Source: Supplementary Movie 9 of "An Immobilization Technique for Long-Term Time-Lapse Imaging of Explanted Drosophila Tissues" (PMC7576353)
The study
The authors hold explanted Drosophila larval and adult tissues in low-gelling agarose under culture medium and film them for hours with a 2-photon microscope.

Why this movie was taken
It tests the method on adult tissue, the testis stem cell niche, dissected 0-3 days after eclosion. traffic jam-GAL4 drives membrane-targeted CD8::GFP (shown in grey) in the somatic lineage, which includes cyst stem cells (CySCs) and their progeny. Single panel. The hub, the niche cell cluster at the testis apex, is labelled and marked with a magenta dot; CySCs are the first row of labelled cells around it. Blue and green dots were added by the authors to follow cells; the blue-dotted cell in the first frame is a CySC. The muscle sheath can contract; drift correction was applied to mildly contracting testes. Printed clock is hh:mm:ss, from 00:00:00 to 01:05:00; frame interval not stated. Scale bar 10 µm.

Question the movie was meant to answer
How do CySCs behave over time in the cultured testis, and what does the membrane label show in the followed cell?

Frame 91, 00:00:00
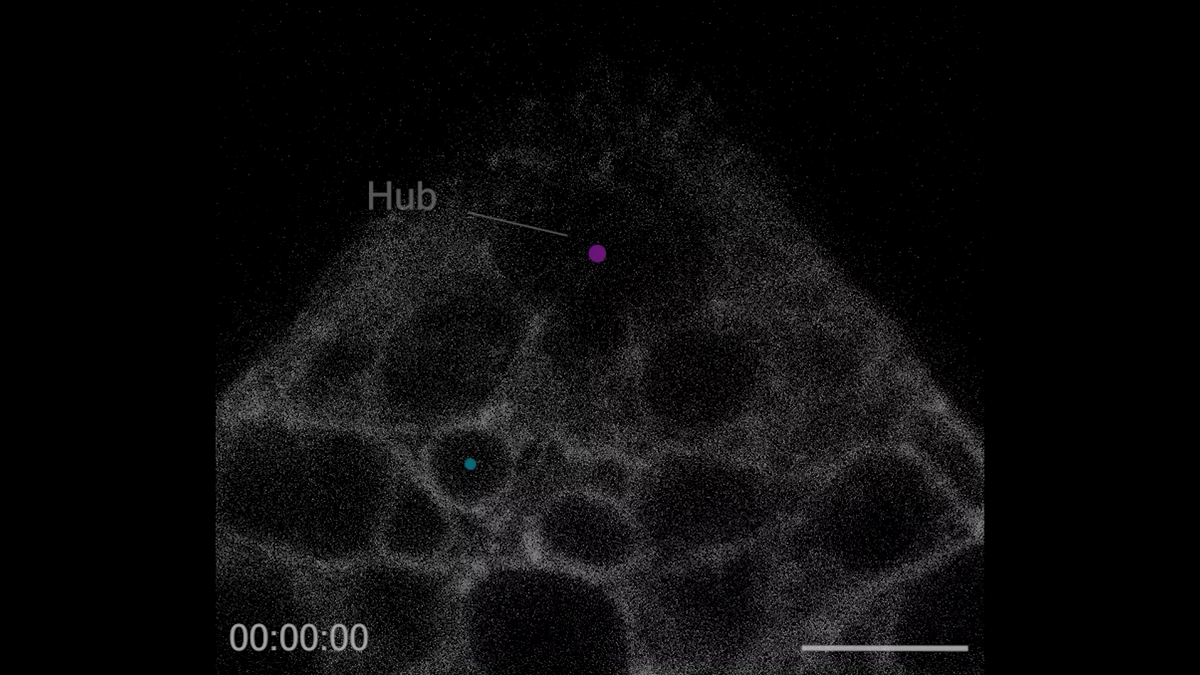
The apex of the adult testis is a stem cell niche in which two lineages share one signalling centre. From other work, the hub secretes Upd and Hedgehog, which maintain the CySCs, and both germline stem cells (GSCs) and CySCs anchor to it. CySCs are the dividing somatic cells here. Daughters that leave the hub normally become non-dividing cyst cells, two of which wrap each gonialblast and its descendants.

Because CD8::GFP is expressed in the somatic lineage, it outlines these thin wrapping cells, while the germ cells remain as dark, unlabelled bodies. Those bordering the dim hub are probably GSCs, and the larger dark profiles farther away are probably gonialblasts or spermatogonial cysts enclosed by somatic membrane.

The followed CySC sits just behind the first germ cells. Its label surrounds a dark, roundish interior about 5 µm across, probably mostly the nucleus, which membrane GFP does not enter. A brighter strand runs from its hub-facing side between germ cells toward the hub, consistent with the extension by which CySCs keep niche contact, though one optical plane cannot prove they are continuous.

The niche looks intact, with no furrow or paired daughters at the followed cell. Its roundness alone does not show mitosis. The experiment asks whether CySCs stay active, and perhaps divide, in culture.

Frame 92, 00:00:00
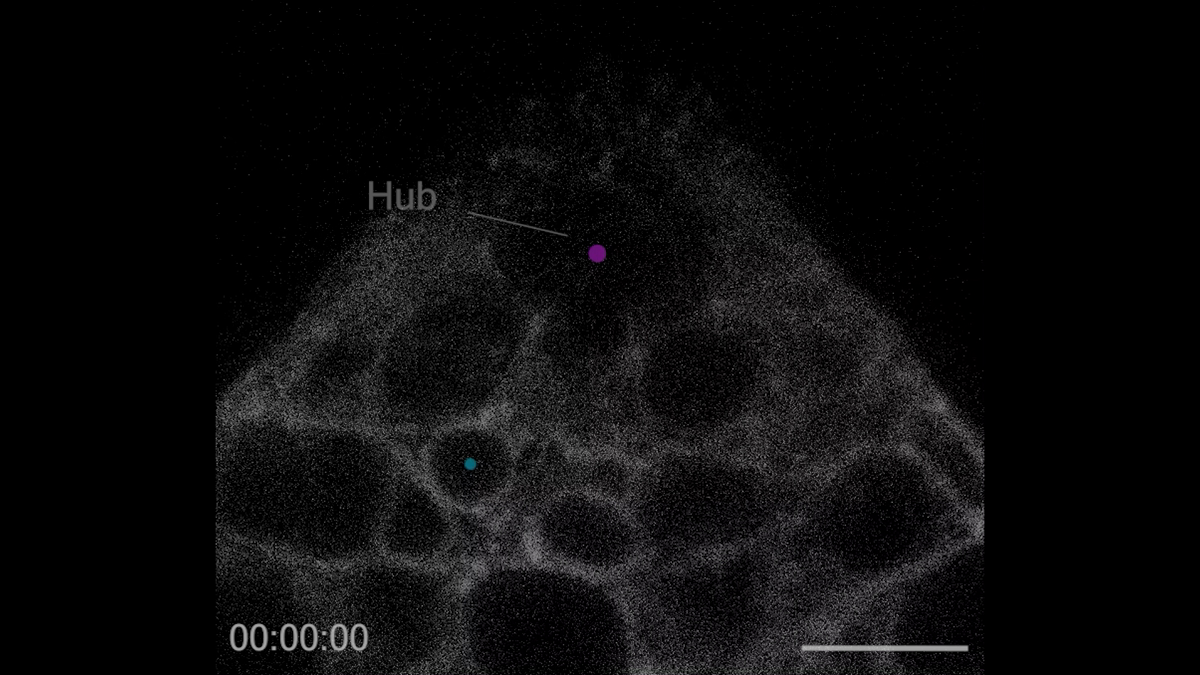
The niche has not visibly changed, and because the clock still reads 00:00:00, no biological time has passed. This view therefore cannot tell us whether the cells are quiet or active. It only fixes the starting state against which later behaviour can be judged.

In that state, the followed CySC is a single cell with one continuous CD8::GFP outline around one dark interior, and the brighter membrane on its hub-facing side is still there. It has no constriction or new membrane partition that would indicate cytokinesis. Whether it is in interphase or already preparing to divide cannot be settled, because the label marks neither chromosomes nor the spindle. The somatic membranes around the neighbouring unlabelled germ cells also hold the same arrangement, because this is the same recorded moment held on screen rather than a second measurement of the tissue.

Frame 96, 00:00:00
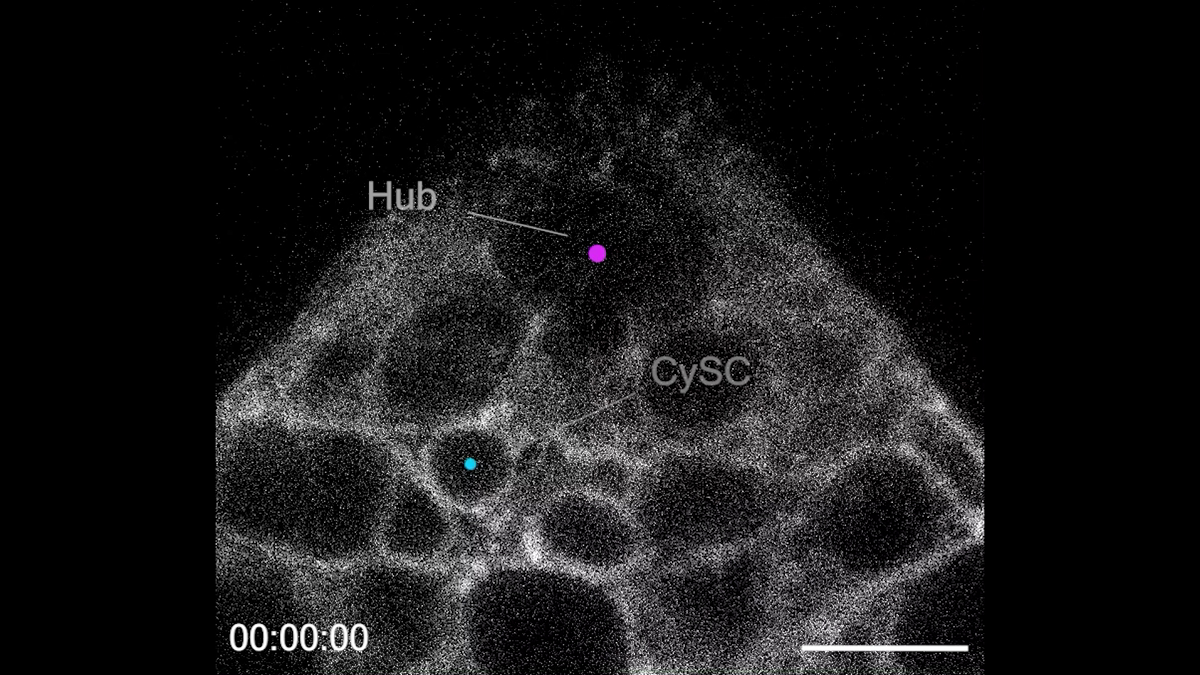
The niche has not changed: the clock still reads 00:00:00, and the whole image, annotations included, brightens together as the movie fades in. The stronger CD8::GFP signal therefore does not mean that the somatic cells have raised expression.

The brighter view does show the followed CySC's anatomy better. Membrane label is densest on its hub-facing side and continues more faintly between two probable GSCs toward the hub, which supports a niche-contacting extension without proving continuity. The ring around its dark interior may include ER or nuclear-envelope membrane as well as cell surface, since CD8::GFP also passes through internal membranes. If so, the ring is not simply the cell's outline, as I implied earlier. Some similarly small dark profiles nearby could likewise be nuclei of other CySCs or early cyst cells rather than germ cells. Nothing here indicates division.

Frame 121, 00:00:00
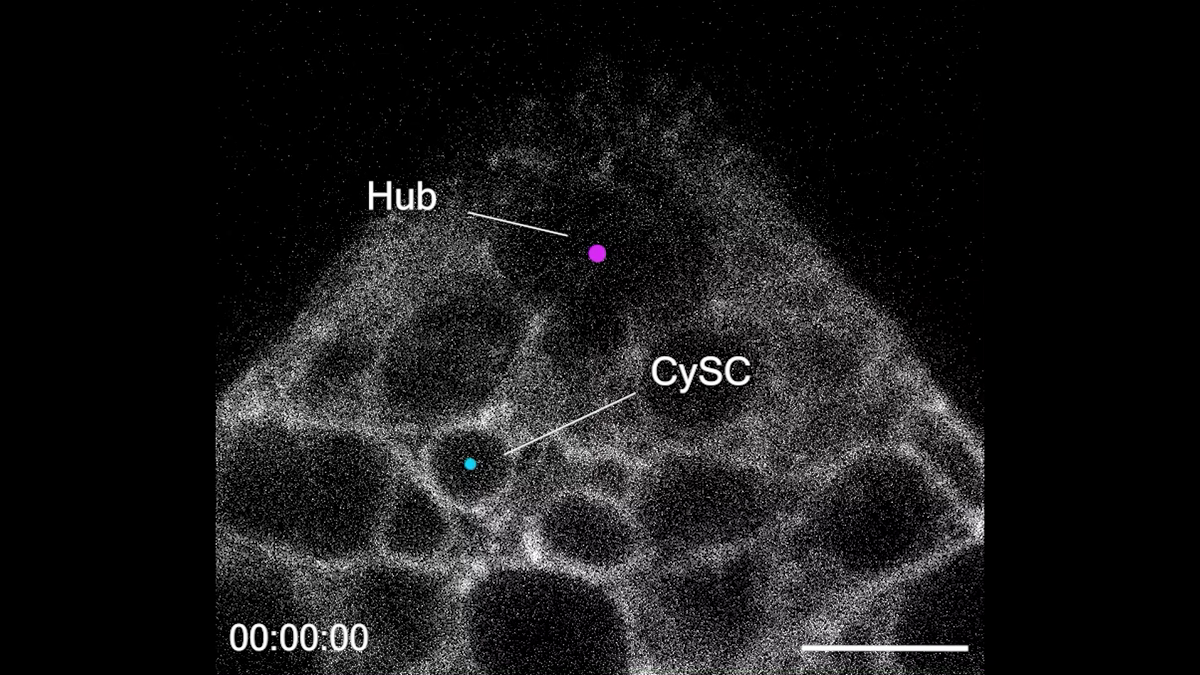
The niche has not changed, and no biological time has passed: the clock still reads 00:00:00, and the somatic membranes and the dark profiles they surround match those in the previous view. Only the authors' labels have strengthened, so this stretch says nothing about whether the CySC is quiescent or cycling.

The authors' pointer now clearly assigns the small, round-interiored cell behind the probable GSCs to the CySC class. That identity rests on their annotation and its place in the first somatic row, because CD8::GFP also marks cyst cells and cannot by itself separate a stem cell from its differentiating progeny. The cell still has one undivided dark interior and denser membrane on its hub-facing side. The hub is only about a sixth as bright as the membrane around the CySC. That suggests little reporter there, but not that the driver is silent: other work finds traffic jam-GAL4 active in hub cells, strongly at high temperature (PMC13135205), and depth or focus could also dim the hub.

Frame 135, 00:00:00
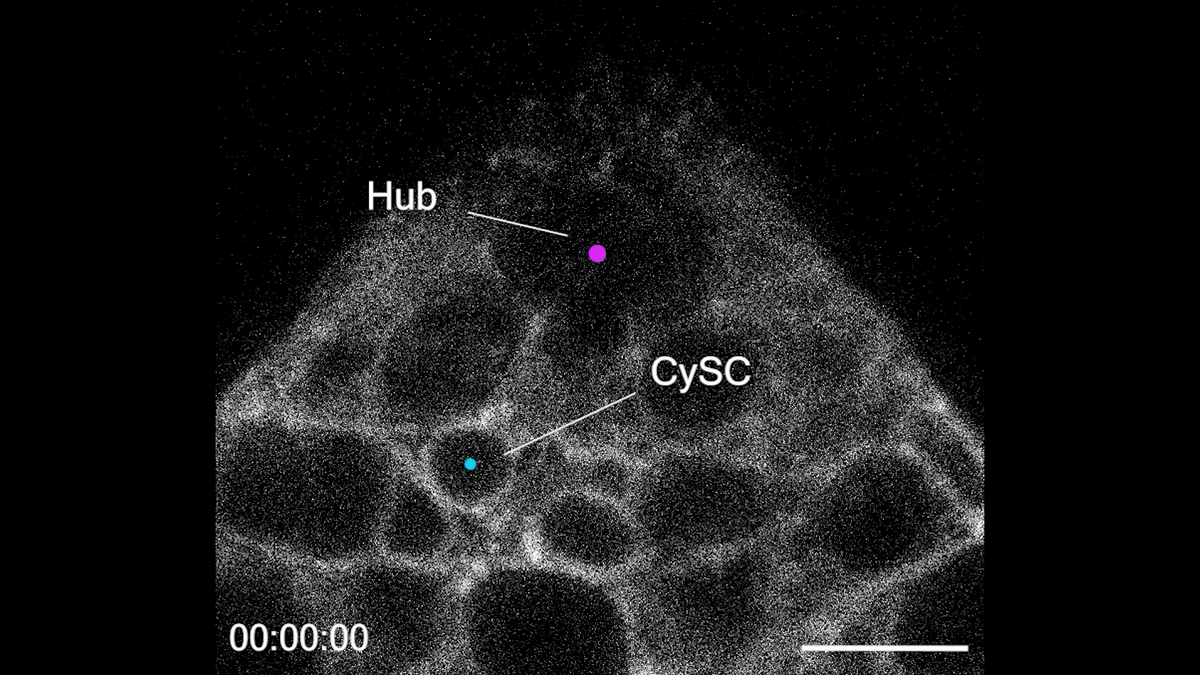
The niche shows no biological change: the clock remains at 00:00:00, and every somatic membrane and dark germ-cell profile keeps its place because the same moment is being held on screen. The stillness therefore says nothing about whether the muscle sheath is relaxed, the tissue is stable in culture or the CySC is cycling.

The followed CySC still has a single round interior bounded by CD8::GFP-labelled membrane. If it divides once time runs, the label could report this indirectly. In other Drosophila cells, mitotic entry rounds the cell and reorganises ER and nuclear-envelope membranes around the spindle, and cytokinesis then draws new membrane between the daughters. A change in the ring around the dark interior, followed by two separate interiors, would be much stronger evidence than roundness alone. None of these changes is visible yet.

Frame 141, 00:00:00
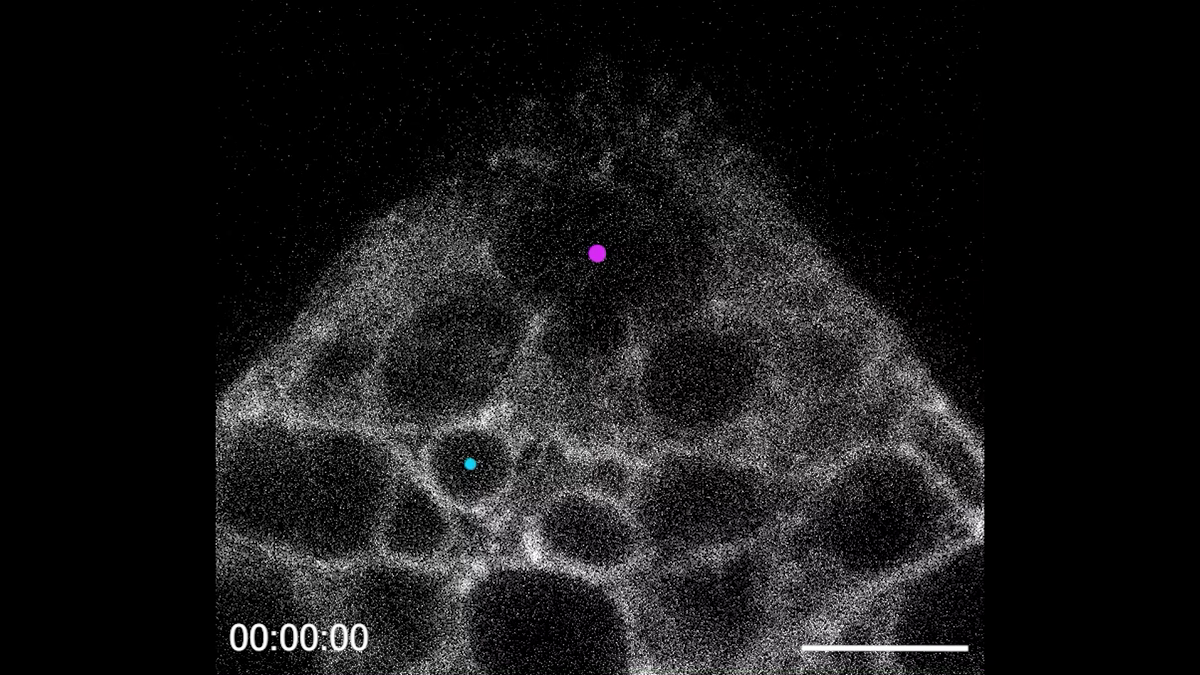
The niche is still at its starting moment: the clock reads 00:00:00 and the somatic membranes have not moved, so neither division nor quiescence can be inferred for the followed CySC.

With the authors' text gone, one more member of the niche can be seen clearly. An unlabelled, rounded body about 6 µm across lies near the hub, on the far side from the followed CySC, and CD8::GFP-labelled somatic membrane borders it. Its size and position resemble those of the large dark cell between the CySC and the hub, so both are probably GSCs, although without a germline marker or a visible hub interface this remains a guess. The arrangement fits the known niche plan, in which GSCs ring the hub and CySC bodies sit behind them, sending thin extensions between them. The followed CySC keeps its single round interior and its denser hub-facing membrane.

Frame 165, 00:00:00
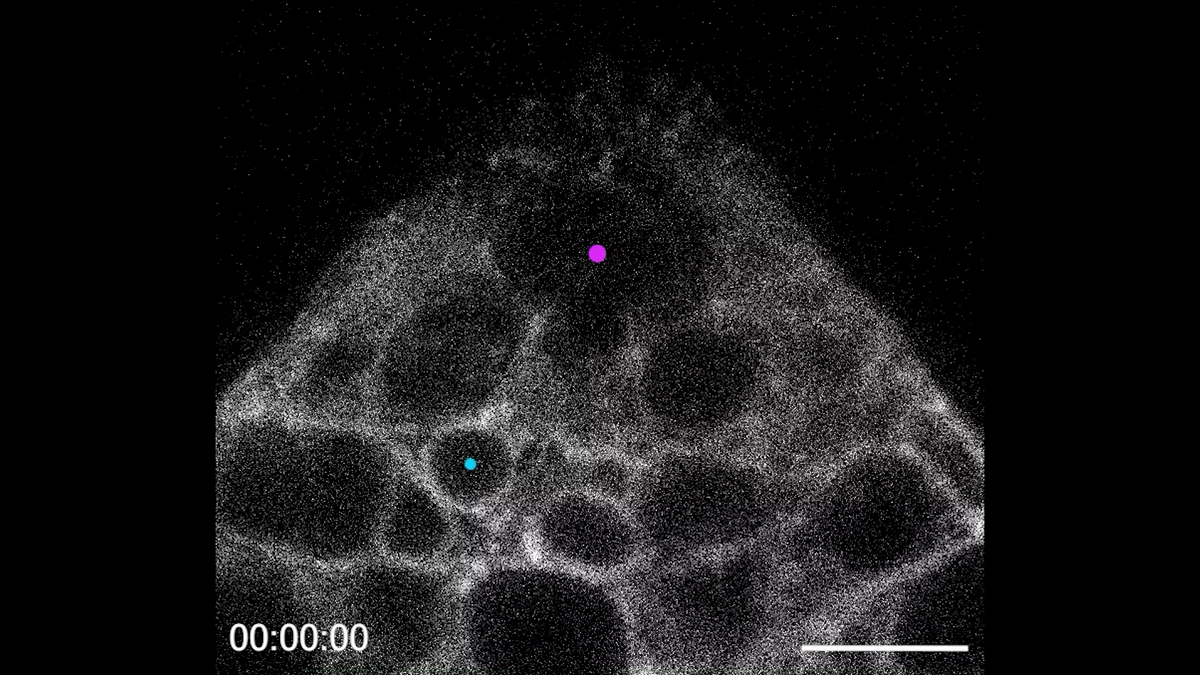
The niche has still not advanced: the clock stays at 00:00:00 and the somatic membranes and germ-cell profiles keep exactly the same positions, because one moment is being held. The interval therefore cannot tell us whether the followed CySC is cycling or whether the muscle sheath is relaxed.

The held view does qualify my picture of thin extensions running between the GSCs. Between the two probable GSCs, CD8::GFP also fills a broad, diffuse territory several micrometres wide that narrows toward the hub, with the brighter strand along one edge. This could be CySC cytoplasm rich in internal membranes, or somatic sheets cut obliquely, and more than one CySC may contribute. The strand thus cannot be assigned to the followed cell alone. That cell retains one round, undivided interior, with no furrow or second nucleus-like profile within its ring.

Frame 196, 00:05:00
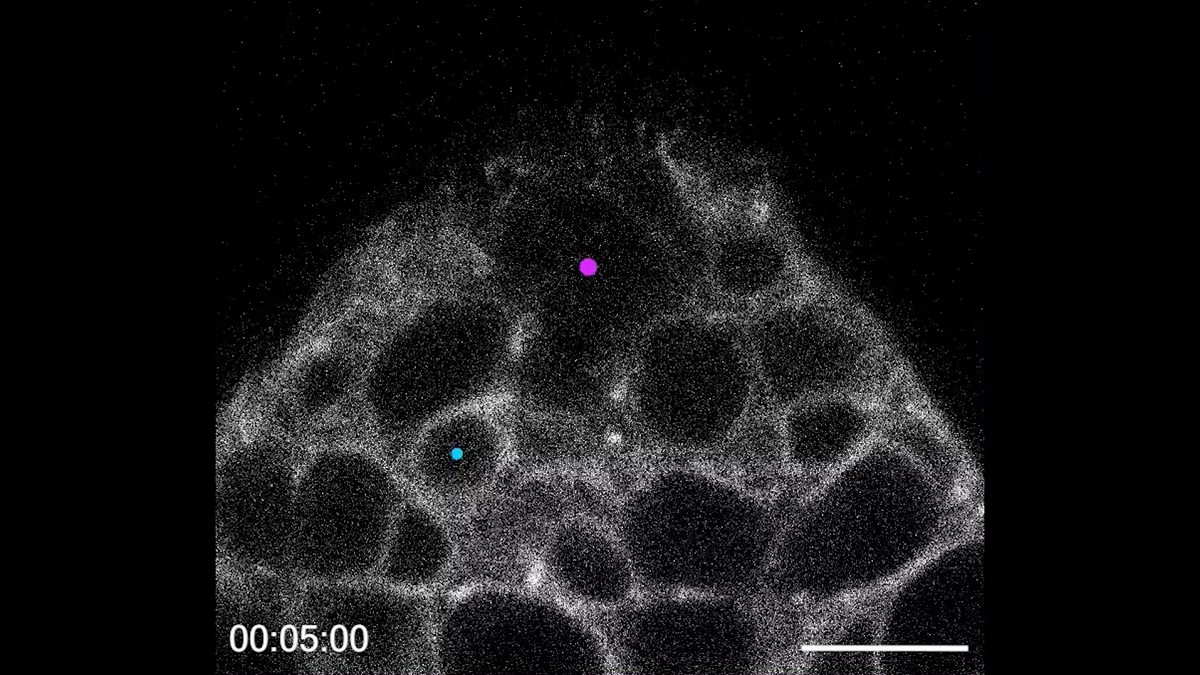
The explanted testis apex has moved over these first five minutes, and the optical section now cuts the niche at a slightly different level. Sheath contraction or settling is the likely cause, since three dark profiles become clear together on the flank opposite the followed CySC, and a membrane now splits one large germline profile in two. CD8::GFP does not label germ cells, so that partition is probably somatic membrane coming into plane rather than germ-cell cytokinesis.

The followed CySC still has one undivided interior, but its border is less crisp away from the hub and faint label extends inward. This could be early reorganisation of ER and nuclear-envelope membrane, or simply a cut nearer the edge of the nucleus, and the shifted plane favours the latter for now. Its hub-facing membrane stays dense.

The broad labelled territory I described between the two probable GSCs now contains a dark profile abutting the hub, perhaps another GSC, so it was partly a plane effect.

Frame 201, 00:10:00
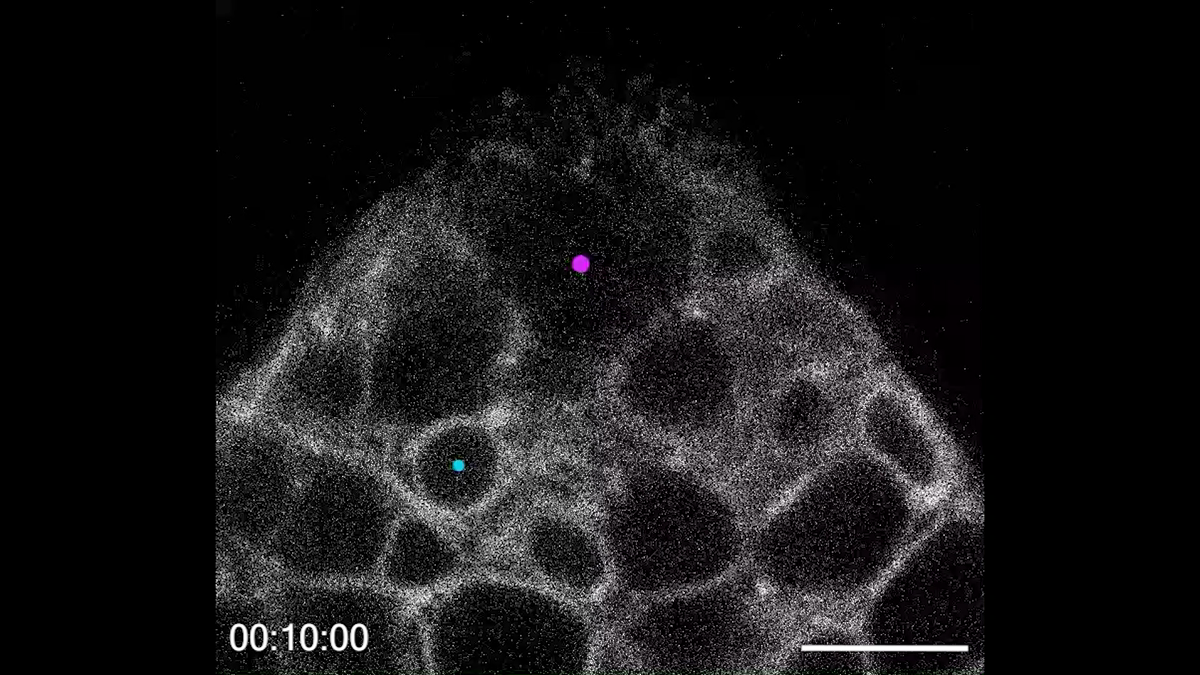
The testis apex is still shifting or deforming relative to the optical plane, more strongly on the flank opposite the followed CySC, so sheath contraction or uneven settling remains likely. There, a dark profile beneath the sheath gives way to diffuse CD8::GFP, another shrinks within label, and an elongated one appears at the edge. Five minutes is too short to infer differentiation or cell replacement from this. The partition between the two large germline profiles has become a broader labelled wedge, supporting somatic membrane entering the plane rather than germ-cell cytokinesis.

The followed CySC's interior is again dark, round and sharply bounded, about 4.5–5 µm across. The label that seemed to extend inward last time was therefore probably a grazing cut near the nuclear edge, not early membrane reorganisation. The crisp ring fits a more central section through an intact nucleus, but mitotic rounding cannot be excluded without a chromosome marker. Its hub-facing side still carries a dense spot, and no furrow is visible.

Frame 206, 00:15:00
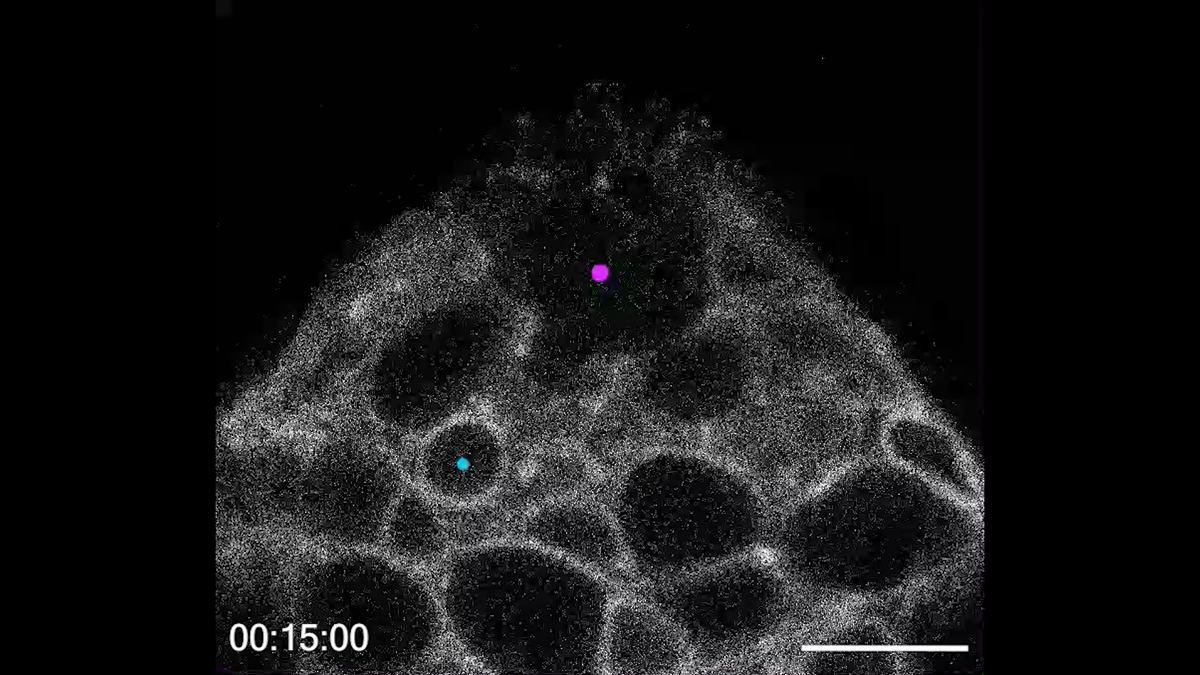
The followed CySC holds its place in the niche while the tissue around it continues to shift through the optical plane. Its centre stays about 14 µm from the marked hub centre, so there is no sign of the cell leaving, although contact with the hub itself cannot be seen here.

The CD8::GFP ring around its dark interior is now more evenly circular, where the label below it previously tapered to a corner, and the interior remains about 4.5 µm wide. This could be early mitotic rounding, but an intact nuclear envelope cut at another level would look the same. The dense hub-facing spot is more diffuse, and there is no furrow or second interior.

Plane change remains the simplest explanation for the neighbours: label replaces the outer of the two germline profiles separated by the wedge, and the small dark profile on the opposite flank disappears. Beside the CySC, label now outlines a fainter rounded profile that touches a bright spot. It is probably a neighbouring cell entering the section, since the CySC itself remains undivided.

